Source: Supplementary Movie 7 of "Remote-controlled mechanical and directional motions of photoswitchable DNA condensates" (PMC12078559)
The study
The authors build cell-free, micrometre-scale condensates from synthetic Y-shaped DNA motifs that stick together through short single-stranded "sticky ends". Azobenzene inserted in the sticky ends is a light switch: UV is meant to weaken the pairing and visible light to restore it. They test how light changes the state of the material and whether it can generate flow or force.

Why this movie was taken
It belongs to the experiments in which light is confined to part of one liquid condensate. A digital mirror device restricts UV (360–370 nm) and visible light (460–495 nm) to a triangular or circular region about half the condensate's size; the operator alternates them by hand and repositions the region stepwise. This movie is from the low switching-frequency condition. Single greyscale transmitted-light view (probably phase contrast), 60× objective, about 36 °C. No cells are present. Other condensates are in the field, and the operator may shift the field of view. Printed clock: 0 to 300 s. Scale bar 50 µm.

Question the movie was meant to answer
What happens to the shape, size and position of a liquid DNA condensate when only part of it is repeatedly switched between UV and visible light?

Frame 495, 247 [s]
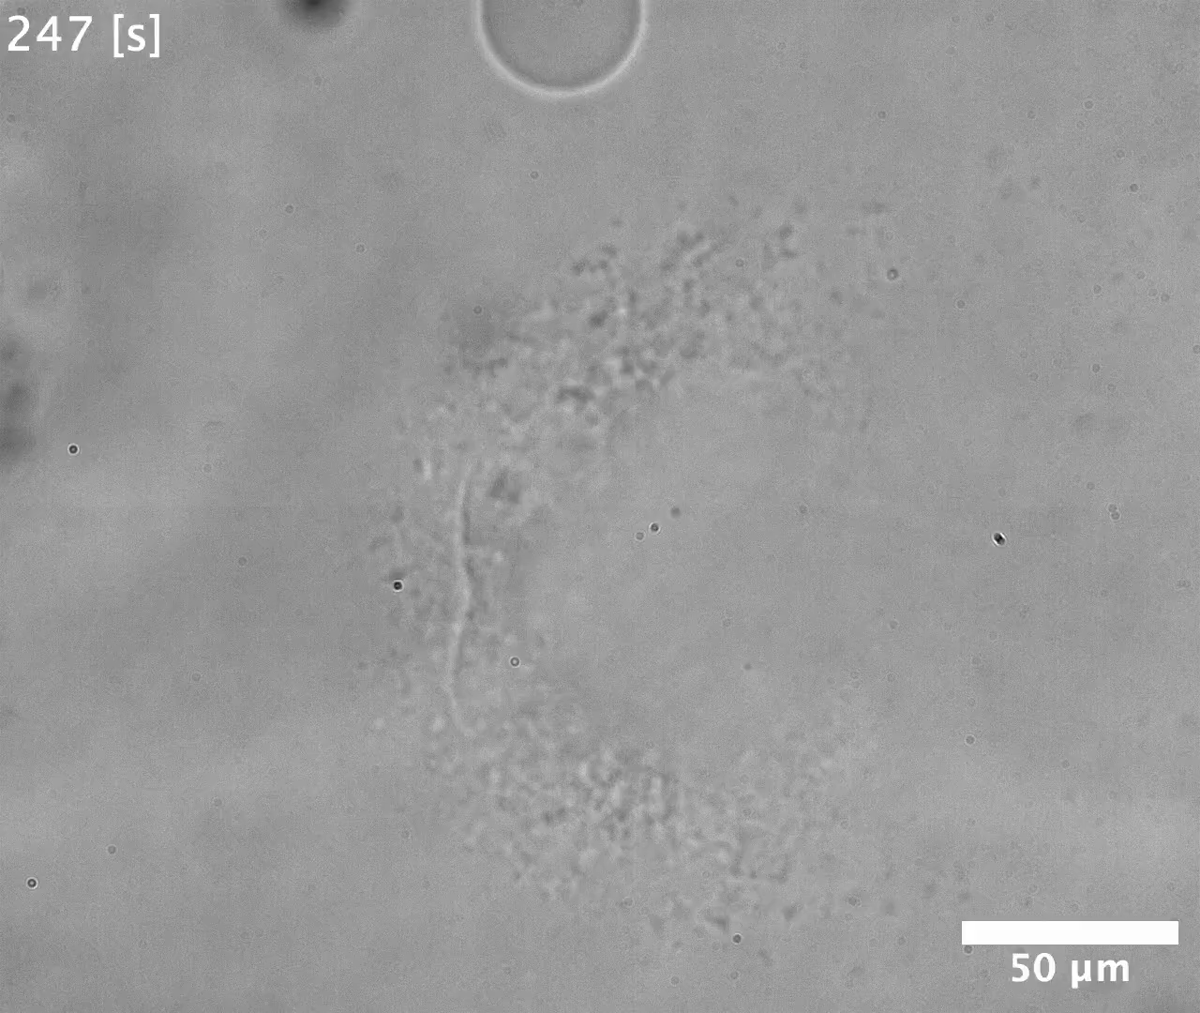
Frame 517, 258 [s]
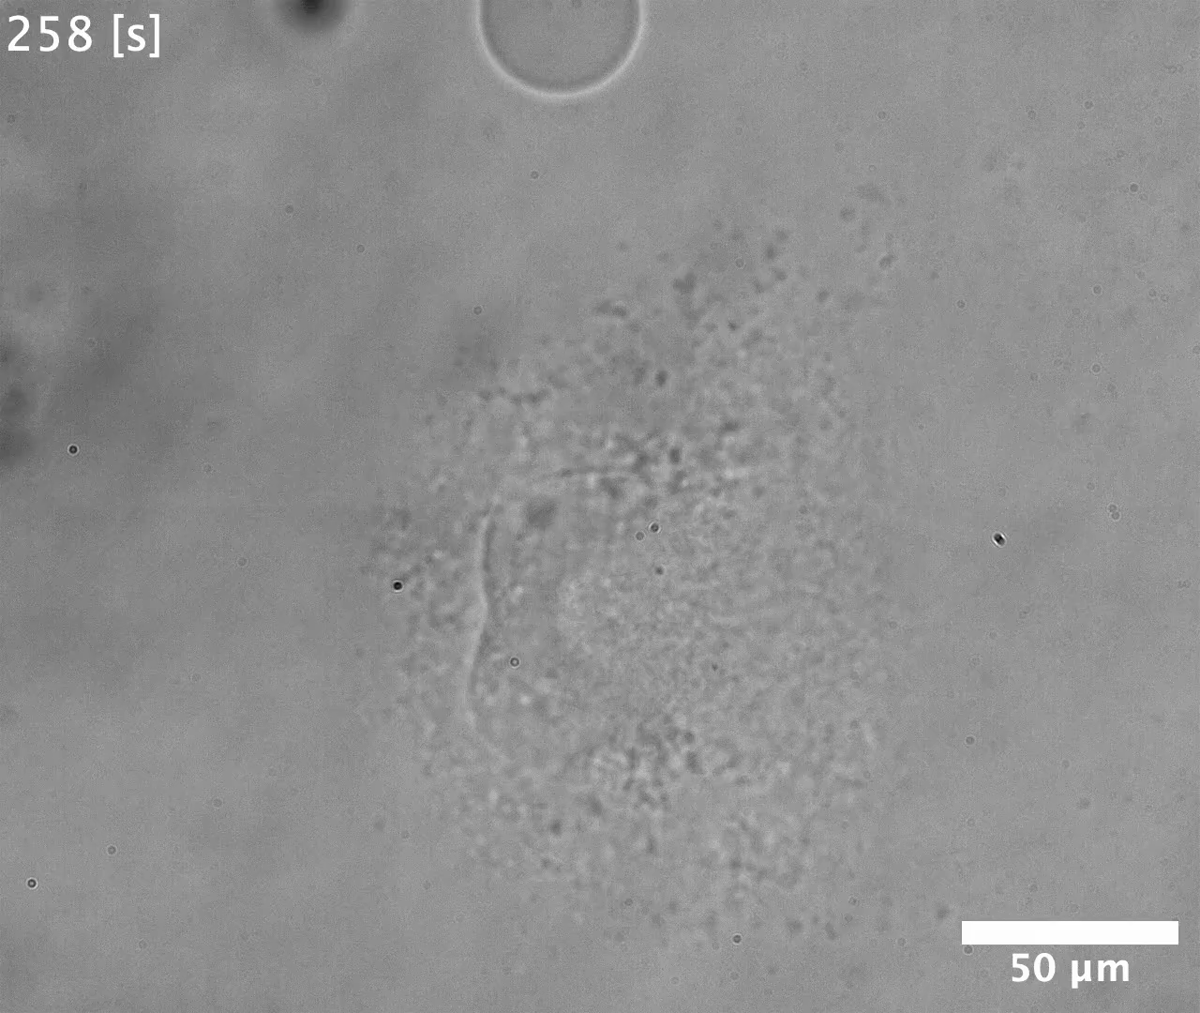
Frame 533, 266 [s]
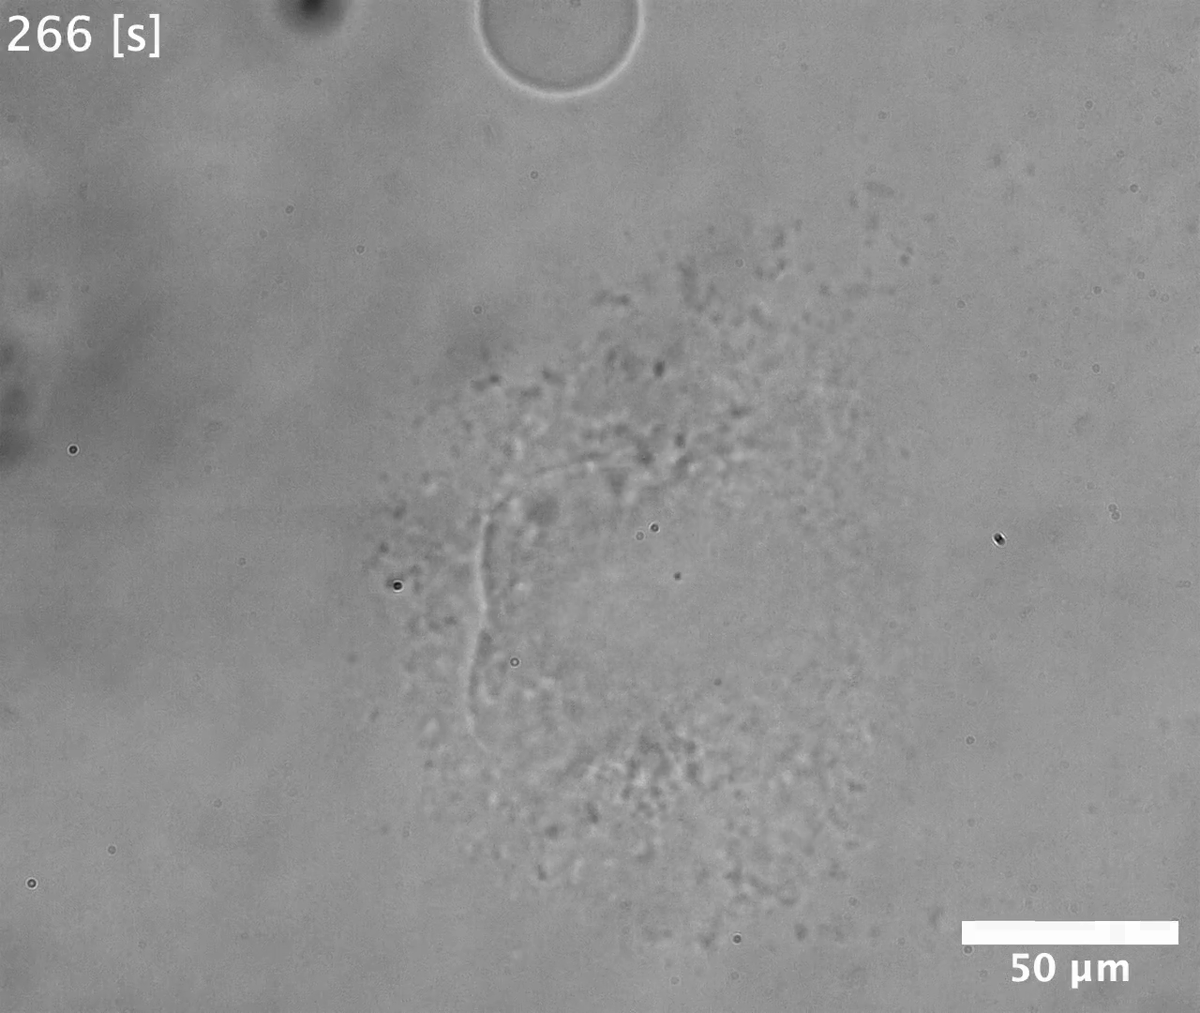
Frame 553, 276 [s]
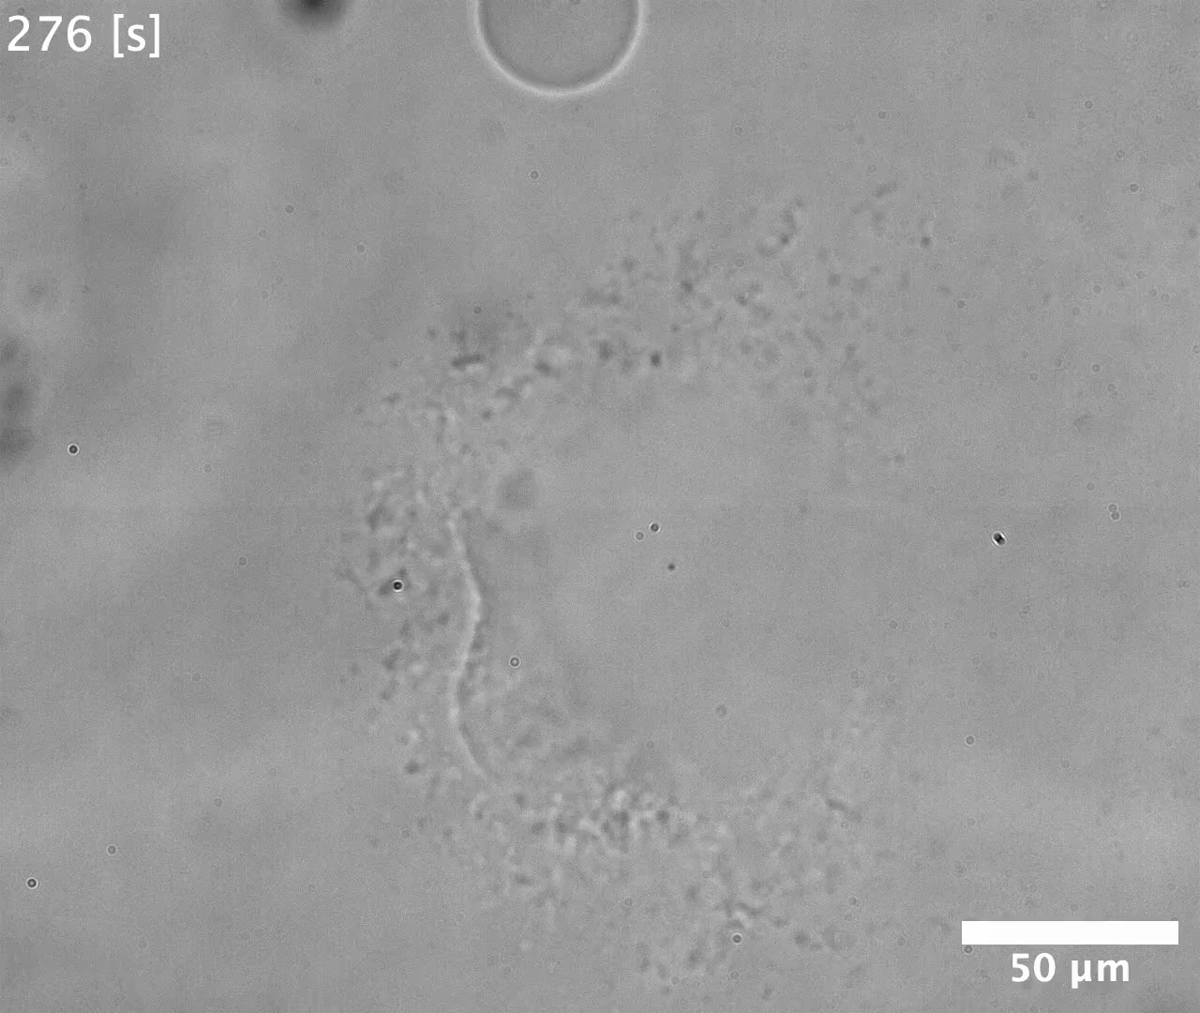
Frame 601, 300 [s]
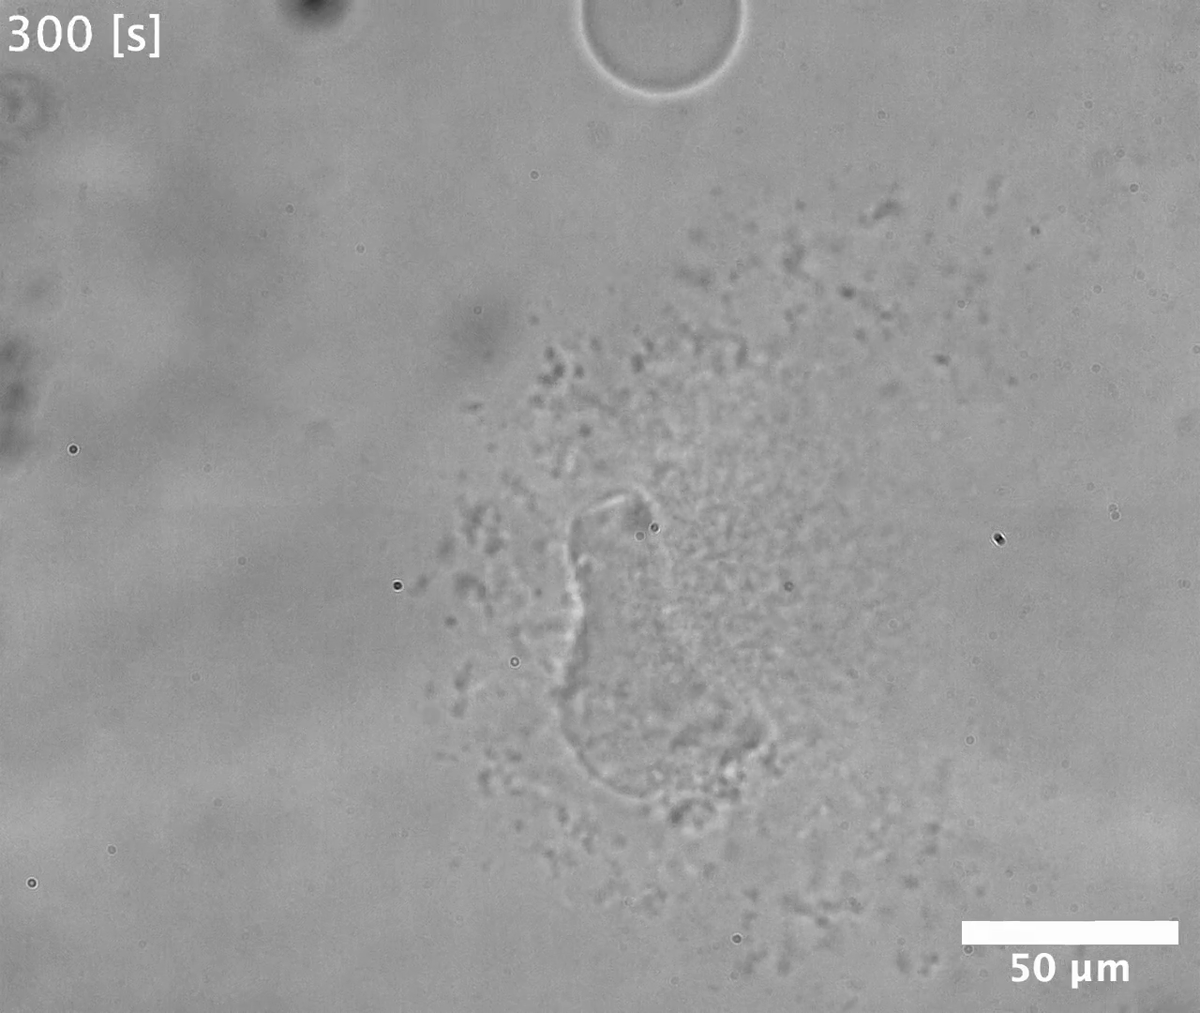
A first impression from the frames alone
The swallowed condensate first ignores the flow, then becomes a reversible tracer of the light cycle. Seen: this body keeps its sample position within 1-2 µm through 222 s although the rim passes over it more than once. From about 248 s it travels roughly 8 µm inward as grains return, moves back outward under the sixth dissolution to about its 222-247 s position by 282 s, then goes inward again by 300 s after correction for the view shift (contact-sheet estimates). It also looks larger and blurrier at 274-282 s and sharper at 300 s. Inference: it was held on the glass or at another height, then became coupled to the re-bonding mesh. Its near-exact return suggests elastic, tethered transport of cargo rather than plain viscous drag; the blurring suggests vertical motion or partial swelling.

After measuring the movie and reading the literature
A bystander droplet starts following the light-driven flow
One small bystander droplet stayed almost still while a large light-driven DNA droplet washed over it, then moved 9-10 µm inward with each of the last two of six visible-light flashes and back out with the surrounding material once in between.

This is one body in one movie, and the start of both its inward moves is hidden by saturated flashes. Its height and composition cannot be tested here.

A large DNA condensate is pushed leftward by repeated UV and visible light on its right side. In its path lies a small dark droplet, 6-8 µm wide. The first reader said that it ignores the flow at first and then becomes a reversible tracer of the light cycle. The description holds; the elastic tether does not follow from it.

I tracked the body against the neighbour that the authors treat as immobile. From 123 to 247 s its medians stayed within about 1.5 µm. The fair test is while it lay inside the rim. From 183 to 199 s, material 6-25 µm away moved 9-14 µm outward and the body about 1 µm. At the 200 s visible flash the rim moved 7-8 µm inward and the body 1 µm. At the 248 s flash it moved 9.2 µm inward and 4.7 µm down, returned after UV to within 0.5-0.7 µm, and moved 7.9 and 4.7 µm again at 291 s. So it followed 2 of 4 visible flashes, the last two. After each of those no body remained at the old place, which makes a mix-up unlikely. The neighbour's steady ring argues against refocusing.

After 248 s the body was carried with its surroundings: outer grains moved -8.0 µm and the body -6.9 µm during the outward phase. The agreement is incomplete. It followed about half of the inner grains' motion in y, moved more than the rim at both flashes, and already followed partly in y during the fifth UV step. Its return fit in x passes the old position by 1.4 µm, so the near-exact return depends partly on when the operator flashed next. One return cannot tell an elastic mesh from a viscous flow that reverses. The body also broadened; vertical motion and swelling remain open.

My reading is a body held on the glass or at another height, later taken up by the contracting remnant and carried passively. The hold and the carrying are seen; adhesion and capture are inferred.

The paper reports the later behaviour for pre-loaded, cross-linked cargo (Fig. 5h, Fig. 7i, j), and cargo in Movie 9 moves out and back over one tracked cycle. Fig. 7c and Supplementary Fig. 11 do not treat this body. I saw no bystander capture in Movies 8-10. What is left is a single unloaded bystander: a new case of a known kind, of modest interest.

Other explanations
1. Elastic tether to a set position (about 10%). For: return within 0.5-0.7 µm, slowing; y settled fast (fit 2.7 s) at 114.0, close to its 113.9 before. Against: outer grains and rim move too, so no tether of its own is needed; the x fit plateau, 114.8±0.55 µm, is 1.4 µm beyond the earlier 116.2, so the match in x partly reflects when the next flash came. One rim row overshot by about 3 µm, two returned within 0.3 µm. Undecided for the mesh as a whole.

2. Two bodies confused (about 5%). For: about 3 s unseen at 247-250 s; a second faint patch before it. Against: no body remains at the old place, and the second flash gives nearly the same displacement.

3. Field shift or refocusing (under 3%). Shift subtracted; first move and return happened with reference motion of 4 px or less; neighbour profile steady.

4. Refraction through the condensate (under 5%). The body is still displaced by several µm on clear background at 268-280 s. Rim passages before 200 s shifted it by about 1-2 µm.

5. Broadening: vertical motion or partial UV swelling, not separable. Glow at the body was 17-24% of peak in the sixth UV step.

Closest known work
PMC12078559 (source, opened): nearest. Same outward and backward dragging of small condensates by UV and visible light. Differs: its cargo is an orthogonal, cross-linked gel loaded beforehand. Left as new: one unloaded bystander that went from held to carried partway.

PMC10275875 (opened by passages): DNA nanostar droplets, lightly adhered to or freed from glass, moving by vacuole popping. It makes a surface hold plausible. Differs: no light or capture in the passages read.

PMC11063173, PMC11187966, PMC10907372 (search listings only, not opened): DNA coacervate wetting and engulfment, light-switched endocytosis of condensates by vesicles, chemically controlled DNA condensation. No cargo shuttling by condensate flow in the listed abstract openings.

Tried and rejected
Body-specific elastic tether: not needed, since outer grains and rim co-move and the x fit passes the old position. Exponential fits of the rim were unconstrained. Field shift and refocus excluded. The first version of the decoupling test (frames 315-361) was dropped as evidence because the body was at or outside the rim; replaced by frames 367-399 and the 200 s flash. Frames 303-309 (body +1.0 µm, grains -2.6 to -3.3) also show no following, but the rim was crossing the body. UV on the body as trigger: weak glow only, not excluded. A check returned no output; checks replaced it.

